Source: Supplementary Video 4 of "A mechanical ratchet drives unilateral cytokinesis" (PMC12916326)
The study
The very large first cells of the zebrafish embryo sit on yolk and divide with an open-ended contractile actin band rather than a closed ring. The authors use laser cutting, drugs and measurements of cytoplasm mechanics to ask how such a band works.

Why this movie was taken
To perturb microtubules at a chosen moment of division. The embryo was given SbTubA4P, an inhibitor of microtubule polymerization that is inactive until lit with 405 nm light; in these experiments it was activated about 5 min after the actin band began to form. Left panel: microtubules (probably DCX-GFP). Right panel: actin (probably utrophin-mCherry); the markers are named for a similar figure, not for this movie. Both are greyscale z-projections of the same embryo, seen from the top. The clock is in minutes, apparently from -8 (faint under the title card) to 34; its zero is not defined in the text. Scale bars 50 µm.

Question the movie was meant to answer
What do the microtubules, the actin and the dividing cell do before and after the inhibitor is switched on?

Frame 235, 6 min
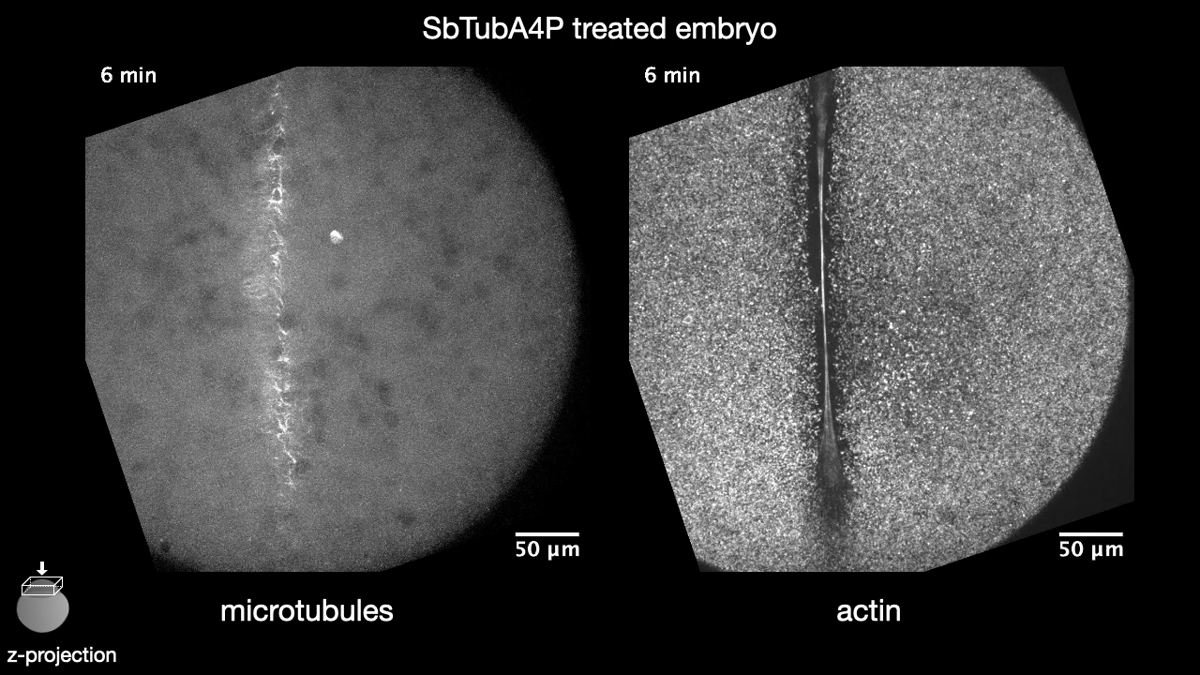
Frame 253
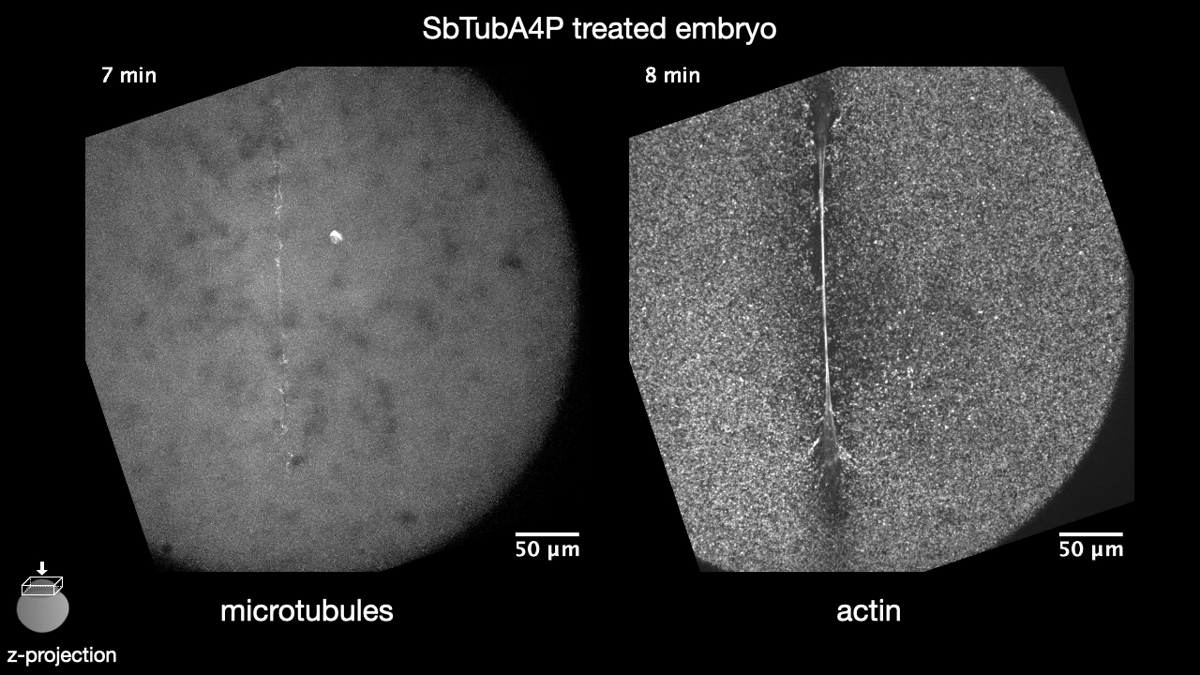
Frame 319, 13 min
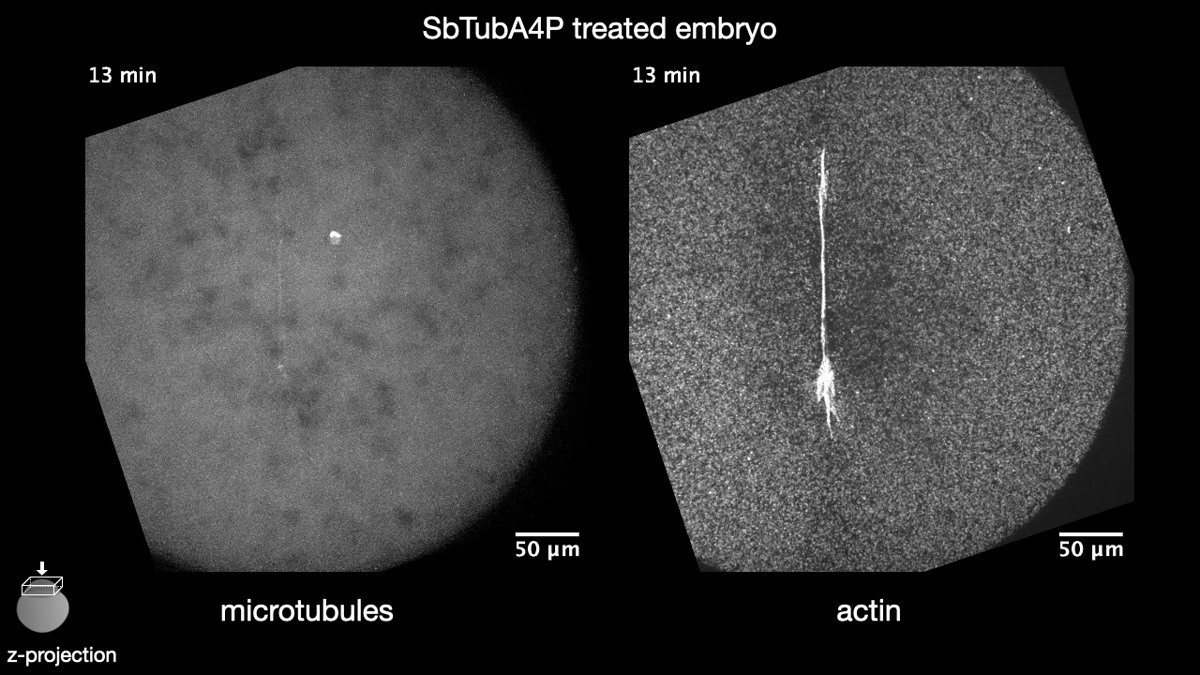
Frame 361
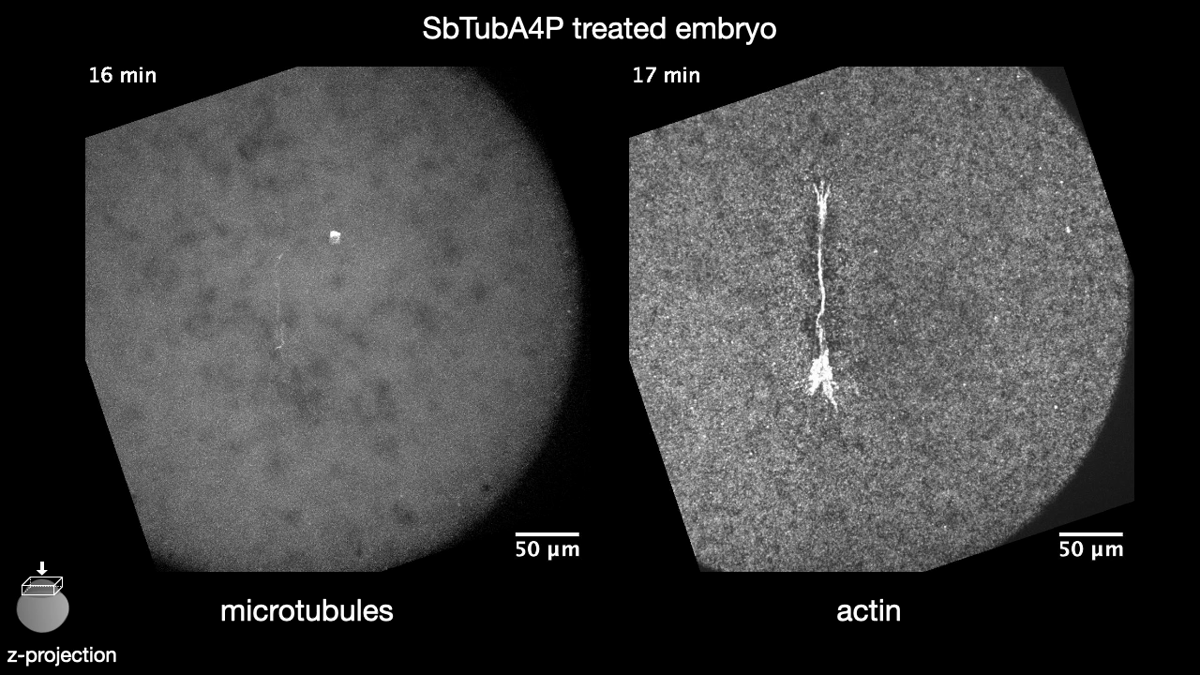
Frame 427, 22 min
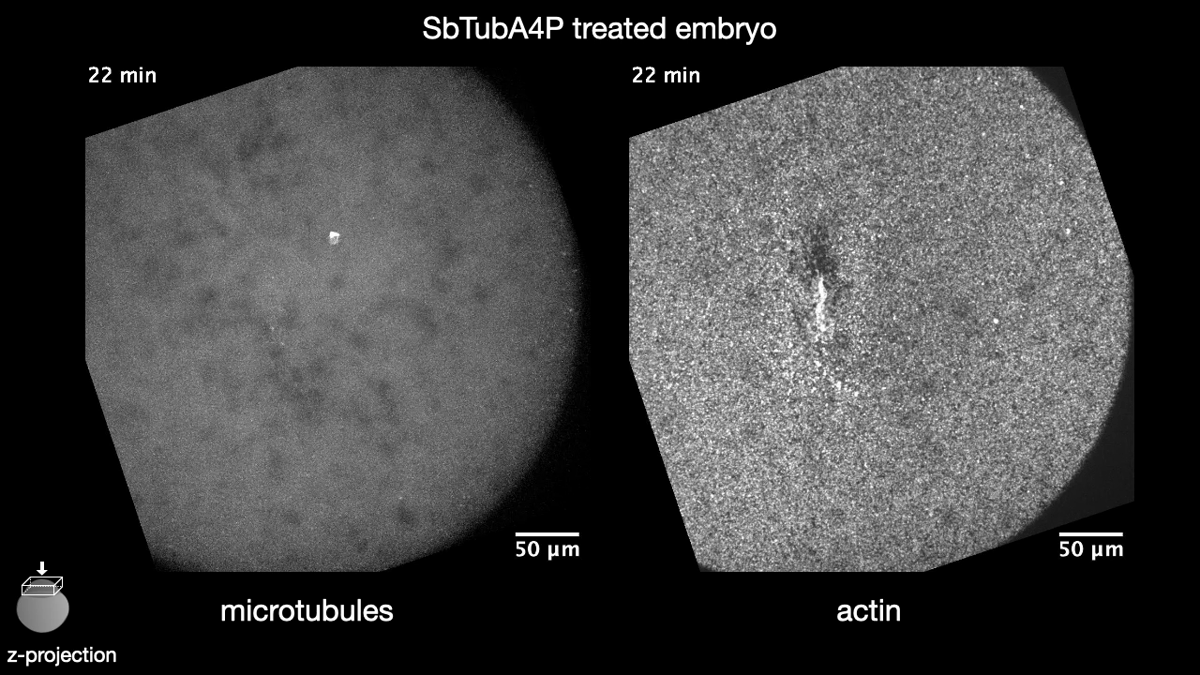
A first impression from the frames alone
Cortical actin dims twice about 20 min apart without asters, and the dimming may sweep across the cell as a wave. Seen: cortex-wide actin dims from about 5-8 min, is lowest near 10-14 min, recovers by about 20-24 min and dims again after 26 min, with no visible asters throughout. The dimming does not look uniform. At 6-8 min and again at 27-28 min, cortex near the former furrow and on one side looks darker while distant cortex, especially beyond the brush end of the band, is still bright. Known: mitotic state can spread through large egg cytoplasm as waves, and cortical contractility follows it. Inference: the cell-cycle oscillator keeps running and may still spread as a front without microtubules to carry it. Fixed uneven illumination could mimic a gradient, since that same side is often brighter.

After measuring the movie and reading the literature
Two actin-dimming waves spread without visible asters
In one fish egg whose microtubule asters had been removed and which failed to divide, the actin layer under the surface still dimmed twice, about 20 minutes apart, each time spreading outward from two places on either side of the failed furrow, and small centrosome-like dots later appeared close to those places.

What is missing comes first: no Cdk1 sensor, no nuclear marker and no second aster-free embryo filmed from above. The claim is limited to one embryo and two events.

In that zygote the asters go within minutes of the flash and the band collapses. F-actin over the whole visible cortex still falls by about a third, recovers, and falls again, with a local period of 19.9 min; the paper gives 15-20 min for the cell cycle.

Neither fall is simultaneous (2 of 2). Each tile was timed against its own range, so fixed illumination cancels. Half-times in the second fall span about 2.6 min, with an error of 0.10 min. Two expanding discs fit it with R2 0.967, one source or a plane with about 0.70. The first fall has a similar map (r=0.86). Origins lie about 110 µm either side of the furrow, not at it. At 33-34 min dots appear in the microtubule panel, 12 and 6 µm from the second wave's foci. Fixing the sources at these dots gives R2 0.962, matched by 0 of 300 random pairs; for the first wave 0.823, matched by 0.7%. I infer centrosomes beside nuclei.

Controls mostly agree. With microtubules, Video 14 dims twice, each time with spindles present, and Video 5 shows two discs at about 71 µm/min after I corrected its scale. Cycloheximide arrest shows only slow decline. A second inhibitor-treated embryo dims and recovers once, then its movie ends.

Several results go against a simple story. Recovery does not map to the dots, and the first wave's left focus is 42 µm off. Foci in Video 5 match spindles only roughly. Furrow microtubules are still fading during the first wave, so only the second is free of visible ones. The front slowed from 110 to 80 µm/min and lags grew 1.55-fold. That speaks against a frozen pattern and fits a phase wave led by faster sites at least as well as an active trigger wave.

The source paper reports wave-like actin loss at M-phase entry with microtubules present and says it was not pursued. Figs 2, 3 and 4 do not show it after microtubule loss. Starfish contraction waves unaffected by nocodazole and nucleus-led waves in frog extract make the principle known. What is left is a new case in a fish zygote, of moderate interest. Several inhibitor-treated embryos with a Cdk1 sensor and a nuclear marker would decide it.

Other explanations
1. Uneven illumination, bleaching or display gain: cannot move per-tile half-times; bleaching would not recover. 0.02.
2. Focus or surface movement: rim moves about 11 px at most; dark discs are two-centred. 0.05 as main cause.
3. The 405 nm flash: leaves one patch on the right but not a second front 27 min later. 0.03.
4. Autonomous excitable actin/Rho waves unrelated to the cell cycle: the paper mentions such waves, but these events are cell-wide, about 20 min apart, at M-phase in controls and absent in arrest. 0.07.
Within the cell-cycle reading (0.8) the mode of spread is open:
5a. Frozen phase pattern, set before microtubule loss and only replayed: predicts equal lags. Observed slope 1.55 (1.28-1.74) is against it; about 0.1.
5b. Phase wave with faster sites at the sources, so that lags grow each cycle: fits the slope and the slower second front. About 0.4.
5c. Active trigger wave: fits the disc shape and the similar speed range, but its speed should stay constant, and it fell from 110 to 80 µm/min. About 0.3.
The remaining 0.03 covers causes not listed.

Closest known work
Nearest is the source, PMC12916326 (opened): M-phase actin-dimming wave in embryos with microtubules; no origin, speed, or microtubule-free case found.
PMC5636809 (passages opened): starfish oocyte contraction waves follow a cdk1-cyclin B gradient, and nocodazole changes neither strength nor pattern. Same principle. Differs: meiosis, contraction at M-phase exit, one direction from one germinal vesicle.
PMC7755385 (passages opened): Xenopus extract, mitotic fronts at 54-67 µm/min from nuclei, read out by microtubules.
PMC7314552 and PMC12979205 (abstracts only). PMC13640693 (opened by keyword, no matches).
Recalled, not opened: Rankin & Kirschner 1997, Perez-Mongiovi 1998, Hara 1980 (cited in PMC5636809), Shamipour 2019.
Left as new: in one zebrafish zygote, the actin-dimming front repeats from two paired sites after visible asters are gone.

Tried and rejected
Plane and single source for the dimmings (R2 0.54-0.70). Furrow as the origin. Rim movement. Early brightening as a front: split-half r 0.00, unusable. Recovery as a front from the same dots: no better than random pairs. Frozen phase pattern: slope 1.55, not 1. Dot detection also returned scale-bar text, a fixed bright particle and a dot near the old furrow that is not a source. Video 5 scale: a check took text for the bar (43 px); the true bar is 65 px, so its speed is about 71, not 108 µm/min. Video 13 brightest-pixel measure is too coarse for a front.

